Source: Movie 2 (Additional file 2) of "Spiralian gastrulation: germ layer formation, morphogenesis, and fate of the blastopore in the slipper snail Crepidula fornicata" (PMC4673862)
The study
The authors use lineage tracing and live imaging to follow the cells around the blastopore (the site where endoderm and mesoderm are internalised) during gastrulation in the snail Crepidula fornicata.

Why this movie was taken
It is part of the basic description of epiboly, the stage at which a cap of small animal micromeres lies over large vegetal macromeres and their derivatives. A live, otherwise unmanipulated embryo is seen from the ventral/vegetal side. The zygote was injected with mRNA for UTPH-GFP (the actin-binding domain of utrophin fused to GFP), which reports F-actin and outlines cells; it is shown in greyscale, one panel. The authors note that this marker often appears brightest in the 4d lineage (endomesoderm). Embryos were kept at about 20 °C. Time-lapses in the study used one frame every 5–10 min; the exact interval here is not given, and the frames carry no clock or scale bar.

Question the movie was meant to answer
How do the micromere cap, its edge and the large vegetal cells behave during early epiboly, and are cell protrusions visible at the edge?

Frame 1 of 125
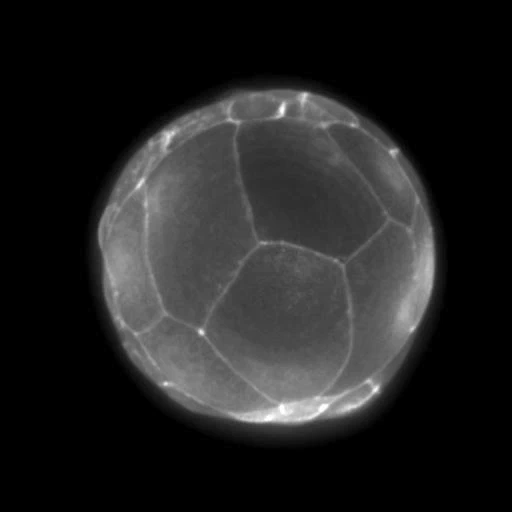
Gastrulation by epiboly is at an early stage here: the vegetal surface is still largely uncovered. A cap of small animal micromeres normally spreads over the large, yolky macromeres and their derivatives. As its rim narrows toward the vegetal pole, it encloses the future endoderm and mesoderm, and the rim's opening becomes the blastopore. Spreading could draw on cap cell division, flattening and rearrangement, on crawling at the edge, or on shape changes in the vegetal cells. The movie can show whether edge cells make protrusions and whether the vegetal cells stay passive.

UTPH-GFP marks the F-actin cortex, so cell contacts stand out against dim, bulky cell bodies. Four very large cells meet around the vegetal pole, two of them sharing a short central border, as expected for macromeres joined at a cross-furrow. Somewhat smaller cells flank them and are probably fourth-quartet derivatives. Much smaller, actin-rich cells sit only at the periphery, consistent with the advancing cap seen nearly edge-on. Their bright junctions suggest a dense cortex, though steep membranes at the embryo's rim also look brighter. The brightest group, at one margin, could belong to the 4d lineage, but brightness alone cannot establish that. No clear lamellipodia or filopodia extend over the vegetal cells yet.

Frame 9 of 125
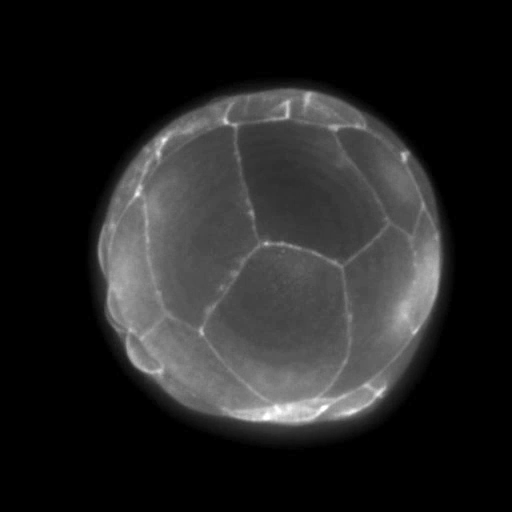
Several small cells on one flank of the cap round up in turn, while the large vegetal cells hold their arrangement. One already bulged slightly from the embryo's outline at the start; a second swells next to it, and a third, further along the rim, goes from a flat profile to a dome edged by F-actin. Rounding in neighbouring micromeres over a few frames is probably mitotic, since animal cells commonly stiffen their cortex and round up before dividing. No daughter cells are visible yet, so large blebs or temporary loss of adhesion remain possible. If these cells are dividing, they would add cells to the cap.

The macromeres keep the same neighbours and the central border keeps its length, so the vegetal cells are not rearranging. Small actin-rich beads become more prominent along one macromere contact, perhaps local ruffling or microvilli. The cap's rim has barely advanced, and no clear protrusions extend from it.

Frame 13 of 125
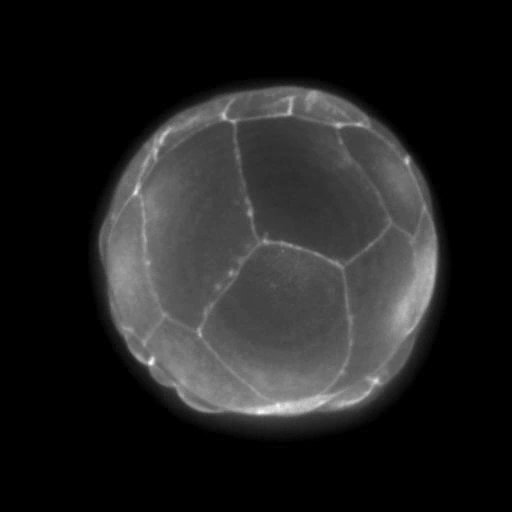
The tall cap micromere divides, and rounding moves on along the rim toward the actin-rich group. The second bulge has flattened back into the outline. The tall dome beside it is indented by an F-actin-lined cleft near its middle, and two low profiles then occupy its former length. The intense F-actin spot between them stays where the cleft formed, as expected when a furrow's actin passes into the new junction between daughters, although nuclei are not visible. Beyond this pair, the next micromere rises from a flat profile into a low dome, so it is probably the next to enter mitosis. Rounding, cleavage and flattening in series fit staggered divisions better than lost adhesion.

The actin-rich, possibly 4d-lineage group thins in profile, either by flattening or because a slight tilt carries it around the embryo's edge. Either way, the cap gains no vegetal ground here. The macromeres keep their contacts, but a tiny actin-rich spike persists at one end of the central border and beads remain on the adjoining contact, so their cortex is locally active. The cap edge still shows no clear protrusions.

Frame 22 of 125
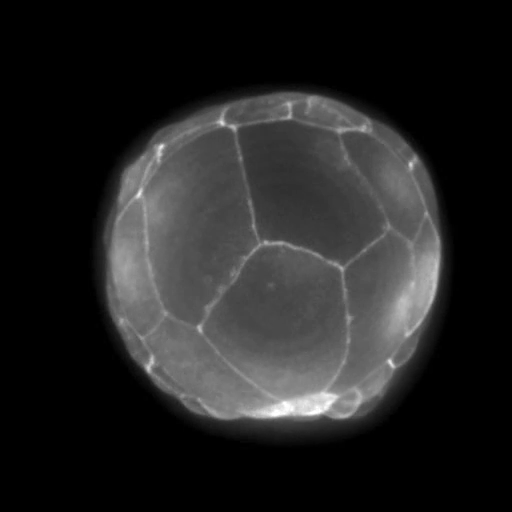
Cap micromeres are dividing on both sides of the actin-rich group. On one side, the dome that had risen last swells further, a cleft splits it near its middle, and two smaller domes settle toward the rim. Almost at the same time on the other side, a micromere swells into a single dome, a cleft indents it, and a short, intense F-actin contact soon separates two smaller domes. That order fits cytokinesis, with the furrow's actin passing into a new junction between daughters, although nuclei are not visible. The earlier bright spot has lengthened into a similar short junction while the cells beside it flatten, as sister cells would.

The slender micromere adjoining the actin-rich group has rounded up, probably to divide next. That group, possibly 4d lineage, brightens and thickens in profile after thinning earlier. The central macromere contacts barely move, so tilt alone is an unlikely cause; cell shape change or cortical actin enrichment may contribute.

The rim now starts to edge over the macromeres on the side opposite the group, by about 3% of the embryo's radius, and shows no clear protrusions. The macromeres keep their neighbours, with only slight cortical beading.

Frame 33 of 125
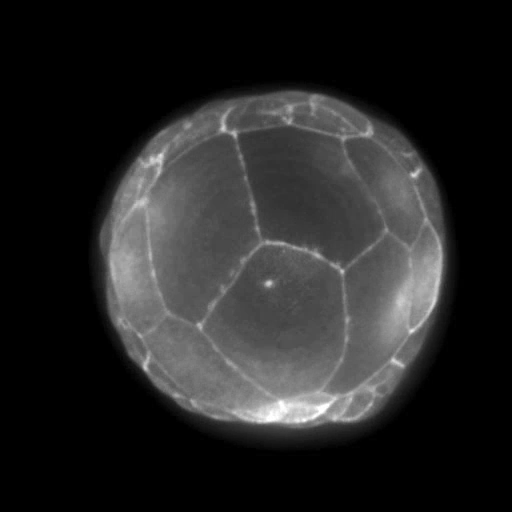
The micromere beside the actin-rich group apparently completes the division that its rounding suggested. It swells further, then a wedge-shaped, F-actin-rich partition appears on the side facing the group, and two unequal profiles flatten back along the rim. This sequence fits cytokinesis followed by relaxation, although the narrower profile could be a neighbour the round cell had hidden. The earlier presumed sister junction further along persists as a straight, intense contact.

The cap now gains a little vegetal ground. On the flank opposite the actin-rich group, its margin shifts slightly inward and its cells show more surface. The central macromere border stays put and the group's side does not recede, so tilt alone is unlikely. Newly divided cells flattening probably contribute.

The macromeres keep their neighbours, but an F-actin focus intensifies quickly on one's free surface, then persists. It could be a localized cortical patch or an attached fragment. Short spikes also appear along the central border, while the cap edge shows no clear protrusions.

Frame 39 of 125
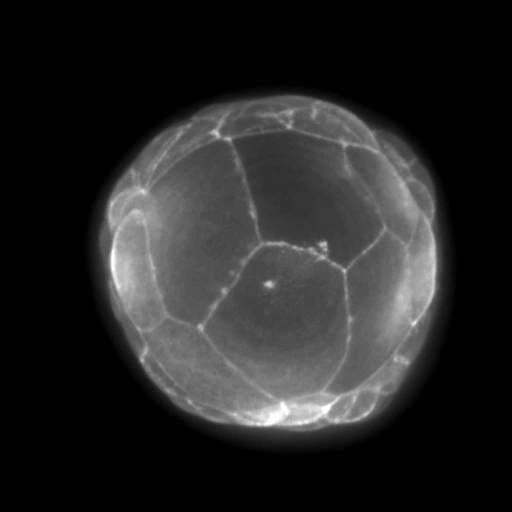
The rounding now spreads from the small cap cells to the larger cells flanking the macromeres. On one side, a big flank cell, probably fourth quartet, turns from angular to a smooth, elongated dome with stronger cortical F-actin. The slender cap cell beside it bulges outward while its margin along the macromere shortens. Both look like mitotic rounding from raised cortical tension, but no furrow is visible yet, and contraction without division would look similar.

On the opposite side, a cap micromere domes out and a large flank cell curves up more steeply. Its contact with the macromere fades along part of its length, probably as the cleft dips out of focus.

The short spikes on the central macromere border grow into a small tuft and reach over one macromere, so this cortex is active even though the four cells keep their neighbours. The tuft could be ruffles or small blebs. Opposite the actin-rich group, the cap rim keeps creeping inward at least as fast as before, by 2–3% of the embryo's radius in these few frames, although its edge stays smooth and shows no clear protrusions.

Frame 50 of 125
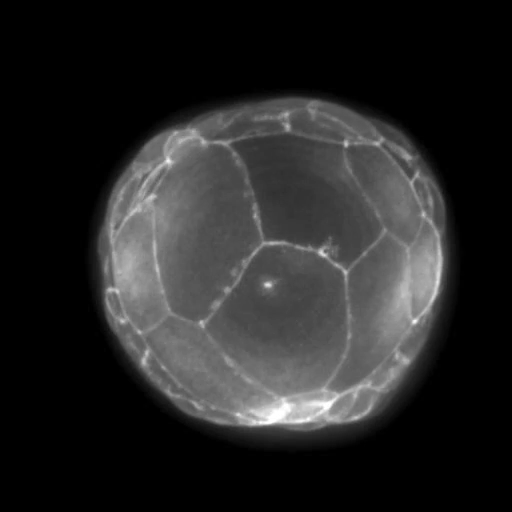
Micromeres on both flanks complete their rounding cycles and settle back into the cap. Beside the large flank cell, the slender micromere bulges abruptly into two overlapping domes. These quickly flatten into long, narrow profiles separated by F-actin-rich contacts, probably sister cells, though one could be a neighbour the bulge had hidden. On the opposite side, two micromeres dome outward and then sink back, leaving short, intense contacts that may be new junctions. Farther along the rim, another micromere now rounds up, so probable divisions remain staggered.

The large flank cell relaxes to an angular shape without a visible furrow, which weakens the mitotic reading. A small F-actin-outlined profile does appear at its outer margin and persists; it could be the small product of an unequal division or a rounded cap cell.

The opposite flank cell flattens and its faded macromere contact sharpens again, supporting a focus effect. The macromeres keep their neighbours, while the central tuft frays and beading increases on another contact. The cap gains little ground, without clear edge protrusions.

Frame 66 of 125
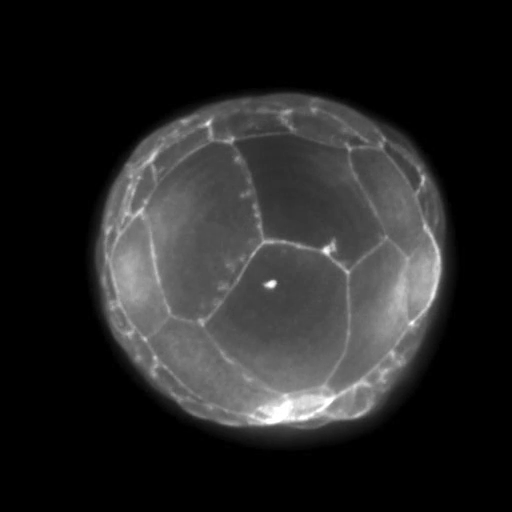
The micromere that was rounding finishes its cycle and spreads quickly. Its dome first gives way to a curved, F-actin-rich contact parallel to the cap margin, with a narrow profile on the macromere side. The dome then collapses and that profile widens into a flat edge cell, with short junctions at both ends. This fits a division that places one daughter nearer the macromere, then relaxation of the mitotic cortex; a previously hidden neighbour could look similar.

The change is fast at first, then the new contacts mostly hold. Cap cells expose more surface here and the adjoining flank cell's tip draws back, but the margin scarcely advances over the macromere. The small profile beside that flank cell sinks into the rim, making a rounded cap cell somewhat likelier than an unequal division product.

The macromeres keep their neighbours. Actin-rich beads spread from two contacts onto one macromere's surface, while the central tuft compacts. The isolated actin focus shrinks, then re-brightens and enlarges, so it is changing rather than a fixed mark. No clear edge protrusions appear.

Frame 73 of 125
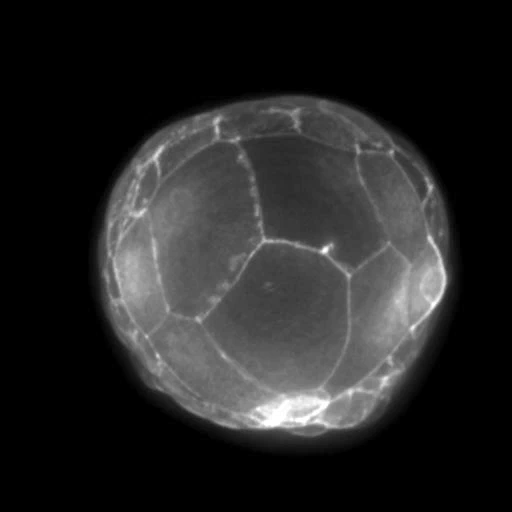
A small cell on the flank opposite the rim's recent division site now rounds up or is cut off from a larger one. At the outer margin of the outermost flank cell, a curved F-actin contact appears first at the embryo's edge, then bows inward until it outlines a rounded profile, while the surface bulges. An unequal division could produce this, but so could a cap micromere rounding up and pressing into the flank cell; no furrow separates the two.

Next to the actin-rich group, cap micromeres expose broader surfaces and clearer junctions, but the margin barely moves. Slight embryo rotation may contribute to the exposure elsewhere.

The macromeres keep their neighbours. The isolated actin focus stays bright, then abruptly drops to a faint remnant, consistent with either a detaching fragment or rapid patch disassembly. Beads along one macromere contact swell into rounded lobes, favouring small blebs over spikes there, while the central tuft compacts further. The cap edge shows no clear protrusions.

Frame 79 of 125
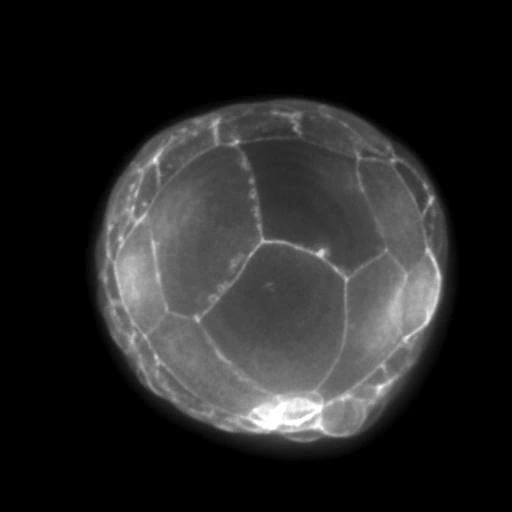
The micromere next to the actin-rich group rounds up again, continuing the staggered cycles along the cap. Its broad, flattened profile gradually contracts into a near-sphere bulging from the rim, with a continuous F-actin cortex, probably as cortical tension rises before mitosis. No furrow is visible, so contraction without division remains possible. Beside it, a small rounded F-actin profile becomes clearer where the actin-rich group meets the macromere contact; it could be a small cell of that group or a local bulge of membrane.

At the outermost flank cell, the curved contact fades within two frames and the bulge eases. An unequal division is therefore unlikely, since a new cell boundary should persist. The contact lasted about seven frames, much like the domes elsewhere on the cap, so a cap micromere that rounded against the flank cell and then relaxed fits well; a transient bleb or membrane fold remains possible.

The macromeres keep their neighbours. The central tuft shrinks to a rounded knob while the blebs along another contact persist. The cap margin barely advances and shows no clear protrusions.

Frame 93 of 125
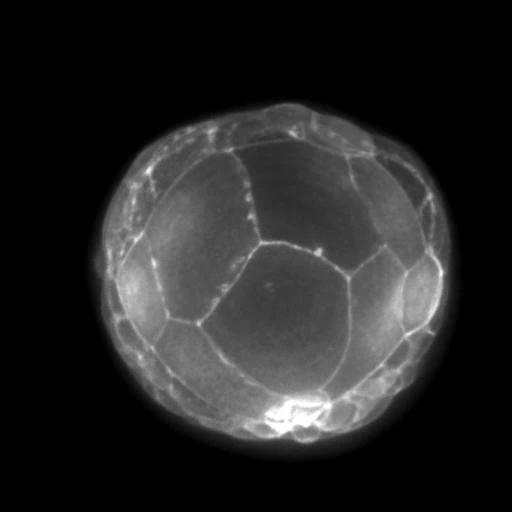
The round micromere beside the actin-rich group now appears to divide, supporting the mitotic reading of its rounding. It stays nearly spherical at first, then an F-actin-rich partition quickly cuts a small wedge from the side away from the group. The larger profile softens, becomes rounded again and persists next to the wedge. This fits unequal cytokinesis, though the wedge could be a neighbour the sphere had hidden.

Other cap cells follow in staggered order. Beside the outermost flank cell, one bulges and settles, leaving a short, intense contact, probably a new junction. On the opposite side of the embryo, another domes, then eases as its neighbour swells. A small rounded cell also emerges outside the actin-rich group.

Near those opposite domes, the cap margin moves slightly over a flank cell, whose exposed end narrows. The central macromere junctions hardly move, so tilt alone is unlikely, and crowding from cap divisions may contribute. The macromeres keep their neighbours and their blebs, and the edge still shows no clear protrusions.

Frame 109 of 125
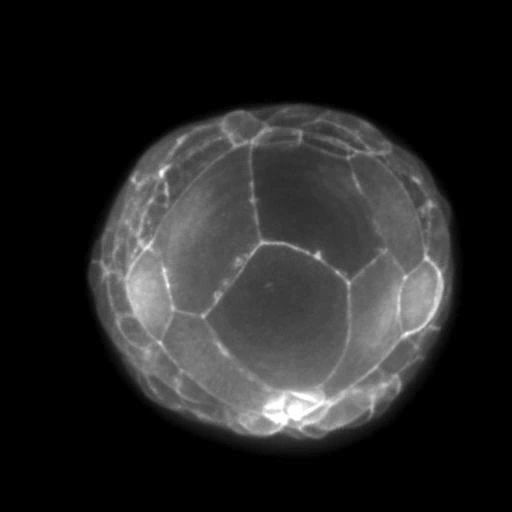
The cap is now gaining vegetal ground, most clearly on the flank opposite the recent domes. There its margin moves gradually inward, its micromeres expose broader surfaces and more junctions, and the bright flank cell and the macromere edge beside it shift toward the centre. The central macromere border stays put and the opposite margin does not recede, so whole-embryo rotation is unlikely to explain all of this. Spreading and crowding of newly divided cells probably contribute, with no clear protrusions at the edge.

Probable divisions continue. One micromere swells into a tall dome, then collapses quickly into thin profiles separated by new F-actin contacts, as expected for cytokinesis and relaxation. A neighbour farther along then rounds up. The near-spherical cell beside the actin-rich group also flattens and spreads, while a compact F-actin focus intensifies inside that group.

The macromeres keep their neighbours, but one contact straightens as its outer end shifts and loses most of its beads. This suggests local remodelling or changed tension; blebs persist on another contact.

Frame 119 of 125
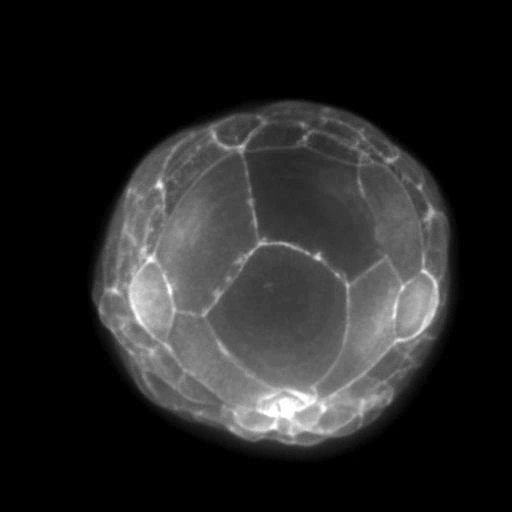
The cap keeps closing over the vegetal cells, again most clearly opposite the actin-rich group. There its rim moves gradually over the macromeres, micromeres broaden, and the macromere contact beneath shortens from its outer end. The two bright flank cells also shift gradually toward the actin-rich group and slightly inward. One end of the central macromere border holds still while the other drifts slightly toward the group, so the vegetal cells are deforming, not simply tilting together. Cap cell spreading probably contributes, although the embryo also narrows slightly in this view.

The rounded micromere at the advancing rim sinks and widens without a clear partition, so the movie does not confirm that it divided. Its macromere-facing edge becomes a strongly F-actin-rich arc, perhaps a junction under tension. On one flank, another small cell domes out late, possibly entering mitosis.

The actin-rich group becomes more compact while small cells outside it expose more surface, perhaps as the cap closes around it. The macromeres keep their neighbours, with smaller surface blebs. Fine spikes line one flank cell–macromere contact, and thin F-actin strands now cross the flat micromeres just inside the rim, but the cap's leading edge stays smooth.

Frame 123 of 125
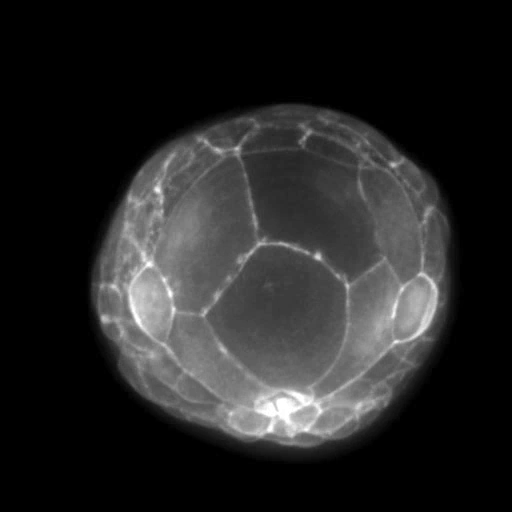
The late-rounding cap micromere on one flank now apparently divides, supporting the mitotic reading. It stays domed for several frames, then abruptly gives way to two profiles with an intense F-actin spot between them, probably a furrow or new junction. A neighbour hidden by the dome remains possible. On the opposite flank, another cap micromere bulges and its rounded outline becomes clearer.

The micromere at the advancing rim keeps flattening and lengthening along the margin. Its F-actin arc opens from a deep cup to a shallow one, as expected if the cortex relaxes after rounding, although again no partition appears.

Beside it, the thin F-actin strands across a flat edge micromere become more distinct, form a ladder, link into a wavy line, then fade. They lie within that cell's outline, between its outer junctions and its macromere-facing margin, and the margin itself stays smooth. Their quick remodelling suggests ruffles, folds or a cortical network in the edge cell, possibly on its underside, rather than protrusions reaching over the macromere.

The macromeres keep their neighbours and blebs, and the cap gains little further ground.

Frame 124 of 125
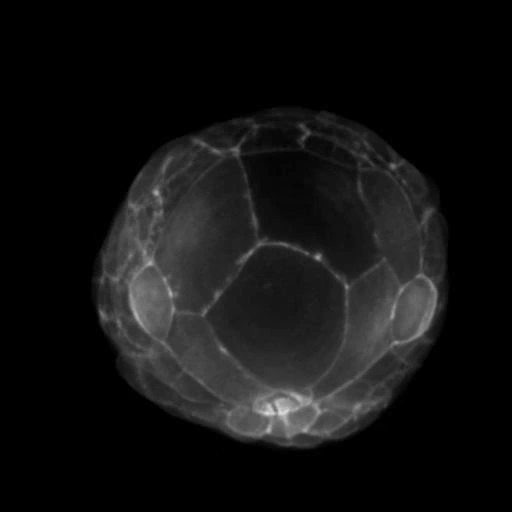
The embryo is nearly static over this step, so nothing in it marks a new phase of epiboly. The late-dividing cap micromere keeps two profiles with the intense F-actin spot between them. The spot dims only as much as everything else, so the new junction persists. The dome looks lower, but its faint outer rim is lost in the dimmer picture, so flattening cannot be judged here. The micromere at the advancing rim keeps its shallow arc, perhaps opened slightly further, still without a partition.

F-actin signal drops together in cell bodies, junctions and the 4d-like group, and the faintest edges vanish altogether. A change in exposure or black level is therefore likelier than actin loss. With less glare, the actin-rich group shows more clearly the lens-shaped outline and thin dark gap it already had, possibly two closely apposed cells or a fold.

The macromeres keep their neighbours, junction lengths and small blebs. The cap margin does not advance, and no new protrusions extend from it.

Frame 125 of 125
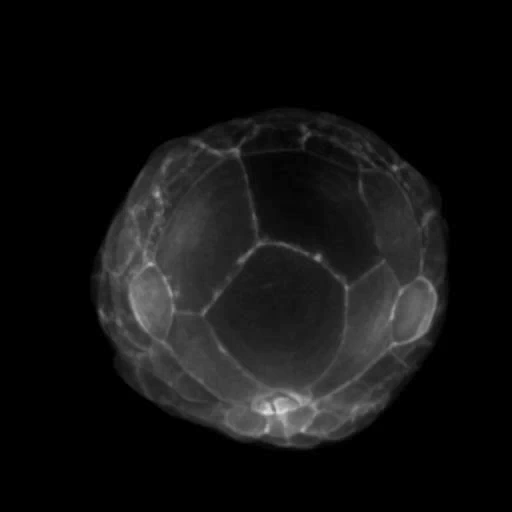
The embryo ends the movie nearly static: over this last step the macromeres keep their neighbours, junction lengths and small blebs, and the cap margin gains no measurable ground. The cap micromeres bulging beside the bright flank cells keep the shapes they already had, so no new rounding can be claimed from one step. Beaded F-actin persists inside the flat edge micromere, between its outer junctions and the macromere, so cortex there probably stays active, but nothing clearly extends over the vegetal surface.

The actin-rich, 4d-like group keeps its lens-shaped outline and dark gap, which makes two apposed cells or a stable fold likelier than a momentary artefact.

Across the movie, the cap advanced slowly and unevenly amid staggered, probable micromere divisions, over macromeres that never exchanged neighbours. The macromeres did change shape: one end of their central border drifted toward the actin-rich group, lengthening the border by about a tenth and pivoting it by about 12°, while an adjoining contact shortened by over a third. That pattern fits cap spreading and division with vegetal cells deforming beneath, actively or passively, while edge protrusions remain unproven.

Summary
Epiboly draws a cap of dividing micromeres over large, yolky vegetal cells, and its narrowing rim will frame the blastopore. In this species epiboly begins at about 48 h, around the birth of 4a–4c, and is about half complete by 60 h [PMC5603038]. At frame 1 the UTPH-GFP cortex shows four macromeres around the vegetal pole, somewhat larger flank cells than the cap's, and a thin rim of micromeres. From frames 9 to 123, rim micromeres round up, apparently divide and flatten in staggered order, with the clearest clefts by frames 13 and 22. Opposite the actin-rich, possibly 4d group, the rim starts to advance after frame 13, covers about half its final distance by frame 50, pauses until about 73, then advances again until about 101 and more slowly after. In total it moves by about a fifth of the embryo's radius in projection. It advances far less on one flank beside the group. The macromeres keep their neighbours throughout but deform, while beads and blebs come and go on their contacts. Spreading and division of cap cells probably drive the advance. Closure remains far from complete at frame 125. At 5–10 min per frame the movie would span roughly 10–20 h, but its interval is unstated.

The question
The movie answers this partly. The cap behaves as a dividing, flattening sheet (frames 13, 22, 33, 66, 93), and its rim advances slowly and unevenly (compare 13, 50, 73, 101 and 123). The vegetal cells do not exchange neighbours, though their cortex is active (33, 39, 73) and they change shape: by frame 123 one end of the central border has drifted toward the actin-rich group, pivoting the border by about 12°, and an adjoining contact has shortened by over a third. Whether they pull or are pushed is not shown. Protrusions at the edge are not demonstrated: the rim stays smooth, and the branched strands (113–123) lie inside a flat edge micromere, so they could be ruffles, folds or deeper membrane. Fine or basal protrusions could escape this view and sampling. The embryo's outline also shifts relative to the macromeres, so slight tilt may exaggerate the late exposure of cap cells near the 4d-like group.

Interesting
1. Macromere contacts form a tuft and bleb-like beads (frames 33–125). This could reflect cortical tension, local loss of adhesion, or imaging stress. I am confident of the activity, not its cause. Faster imaging with a membrane marker at lower light, plus myosin inhibition, would help.

2. Two bright flank cells, on opposite sides of the 4d-like group, become smooth ovals and shift toward it (frames 93–125). In the companion movie of later epiboly, a similar F-actin-outlined pair flanks the brightest group and later rounds beside the narrowing opening. They could be paired fourth-quartet cells preparing to internalise, or cells squeezed by the cap. The shape change is fairly clear; identity is a guess. Lineage labelling with optical sections, and ablation of adjoining cap cells, would test this.

3. The 4d-like group compacts and is crossed by a dark gap (from about frame 101). By the birth of 4a–4c, 4d already has six progeny [PMC5603038]; its vegetal pair 1mL/1mR starts uncovered and is later overgrown by the cap [PMC3724503]. The lens could be such a bilateral pair, or a fold. My confidence is low to moderate. Labelling 4d with nuclear and membrane markers and sectioning in depth would decide.

